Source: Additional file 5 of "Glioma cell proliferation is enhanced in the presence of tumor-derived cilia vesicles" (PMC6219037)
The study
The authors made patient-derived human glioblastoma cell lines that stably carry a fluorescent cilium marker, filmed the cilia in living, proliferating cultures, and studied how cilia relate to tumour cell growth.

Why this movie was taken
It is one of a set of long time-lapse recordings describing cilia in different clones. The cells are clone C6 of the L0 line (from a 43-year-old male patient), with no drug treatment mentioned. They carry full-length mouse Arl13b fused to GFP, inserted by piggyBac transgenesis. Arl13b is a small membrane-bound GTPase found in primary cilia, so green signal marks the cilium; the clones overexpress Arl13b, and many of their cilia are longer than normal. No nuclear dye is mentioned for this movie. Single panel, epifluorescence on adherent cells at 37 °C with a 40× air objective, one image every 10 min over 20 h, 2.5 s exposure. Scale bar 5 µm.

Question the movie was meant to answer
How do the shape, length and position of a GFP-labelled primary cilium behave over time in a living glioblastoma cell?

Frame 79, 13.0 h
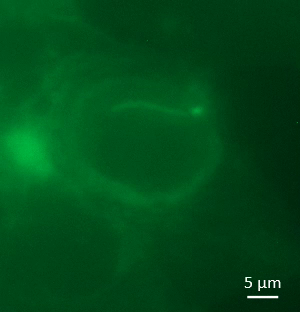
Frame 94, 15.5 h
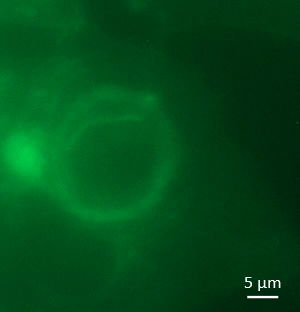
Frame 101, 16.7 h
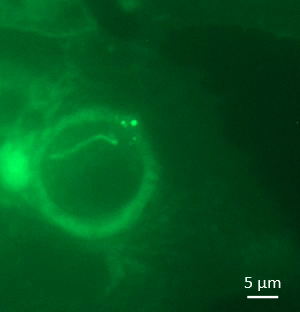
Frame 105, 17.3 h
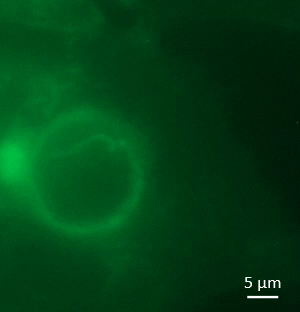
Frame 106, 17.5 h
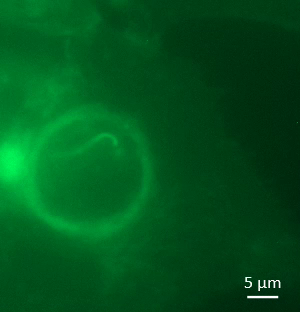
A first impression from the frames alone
The knob separates from the cilium but stays beside the cell. Frames: the knob caps the shaft at 13.0 h. A gap of about 3 µm is open by 13.3 h, reaches about 6 µm by 14.3 h, and is visible with both sides in focus. The shaft keeps about 11-13 µm. The knob then travels several micrometres with the rim of the dark oval instead of floating away. Established: ciliary tip excision and ectosome release are known in other cells. Inference: this is probably tip excision in which the product stays on the parent cell, so local reuse or contact signalling is as plausible as release into the medium. An unseen dim bridge is not excluded.

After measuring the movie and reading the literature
Cilium tip pinches off, lingers, then fragments
In one filmed tumour cell, the bright tip of the cilium pinches off and stays within about 7 micrometres of the remaining cilium for nearly three hours before breaking into small dots, an event the authors already show in their Figure 3a.

What cannot be shown comes first. The movie is single-plane, one colour and ten minutes per frame, with no membrane, centrosome or uptake marker. It therefore cannot establish complete severing, attachment to the parent cell, or reuse. The one available test of attachment, whether the knob steps with the cell, was negative: slow leftward drift is shared (r = 0.94), but vertical motion is opposite and frame-to-frame steps are uncorrelated. The cell fit is noisy, so this is lack of support and not disproof.

The separation itself is clear, in one cilium. An Arl13b-rich knob caps a dimmer shaft through frame 79; from frame 81 to 97 the two are apart. The gap grows from under 4 µm to 6.4-7.0 µm at frames 87-90, then narrows to 3.3-4.7 µm. In the sharpest frames the shaft is 20-27 grey levels above background and the gap core is at zero, so a bridge brighter than 10-15% of the shaft would have been seen; a fainter tether would not. Where segmentation worked the shaft keeps 12-14 µm.

The knob lingers, but only loosely. It moves about 7 µm and shifts 6.6 µm relative to the cell centre. It then breaks into dots at frames 98-102, just after the reader's window, and one spot lies about 1.3 µm from the shaft tip at frame 104.

The best explanation is excision of the ciliary tip. Polarity rests on weak evidence: the dim end follows the cell edge better, but the bright end is the steadier of the two, which points the other way. All 5 of 5 sibling movies opened contain a separated spot, but they were selected for that. Lingering for two hours or more is clear in 2 of 5: file 9, about 5 h, and file 6, about 2 h. In file 13 the spots simply stay put for 14 h, like material stuck to the dish.

The source paper already reports this. The legend says the tip detaches and then breaks into smaller vesicles, and Fig. 3a arrows both stages of this same movie. Fig. 4 and additional file 15 show fixed counterparts lacking acetylated tubulin. Outside this paper, the nearest one I opened shows live ciliary ectocytosis in mouse fibroblasts.

What remains is a measured gap and a residence time of nearly three hours for one event. Local reuse or contact signalling is untested speculation. I score it low.

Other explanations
1. Dim tether or focus gap: both sides sharp at frames 86-90 with the gap core at background, but a tether under 10-15% of shaft signal is possible, and the gap narrows again after frame 90. 10%.
2. Reversed polarity (knob is base or pericentrosomal membrane, shaft is a shed cilium). For: haze around the knob before separation; during 5-8 h the bright end is steadier (s.d. 6.9 v 14.0 px). Against: knob breaks into dots, shaft stays over the cell for 7 h, end tracking against the cell edge. No centrosome marker. 5-8%.
3. Unrelated vesicle at the tip: knob and shaft are continuous, frames 60-79. Below 3%.
4. Where the product sits: retained or trapped by the cell 50%; slow drift in a confined space 30%; stuck to dish, debris or a neighbour 20%. A fixed spot is disfavoured by the 7 µm move; file 13 shows what fixed spots look like.
5. Arl13b overexpression enlarging the bulb: probably contributes. Parental cells without the transgene also show Arl13b+/acetylated-tubulin-negative puncta, 16/223 ciliated cells, so it is not purely a transgene effect.

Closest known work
PMC6219037 (opened): nearest; the same cilium and the same event, published as tip excision. Left as new: only a gap width and a residence time for one event.
PMC11724091 (passages opened): live ciliary ectocytosis in MEFs with ARL13B-mNeonGreen and LifeAct, scored as visible separation of ARL13B-positive membrane; other cells, no residence time in the passages read.
PMC6699714 (passages opened): whole-cilium shedding, with tip decapitation discussed as separate; here most of the shaft stays.
PMC9438925 (passages opened): review listing tip EV release, including this paper.
PMC5660509, Phua 2017 (tried, not available): cilia excision, known only through citing papers.
PMC8492061 (abstract only): C. elegans tip EVs go to the environment; periciliary EVs are phagocytosed by glia.

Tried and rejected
Tether search by line profile: none above about 10-15% of shaft signal. Focus or flicker artefact: gap persists in sharp frames. Rigid co-movement with the rim: rejected, 6.6 µm relative shift and uncorrelated steps. Polarity reversal: weakly disfavoured, with one measure against my reading. My first report said file 6 lingered about 3 h; closer frames give about 2 h. Automated gap lengths in file 6 jumped between objects and were discarded. Searches found no paper on products staying on the parent cell, weak evidence of absence.

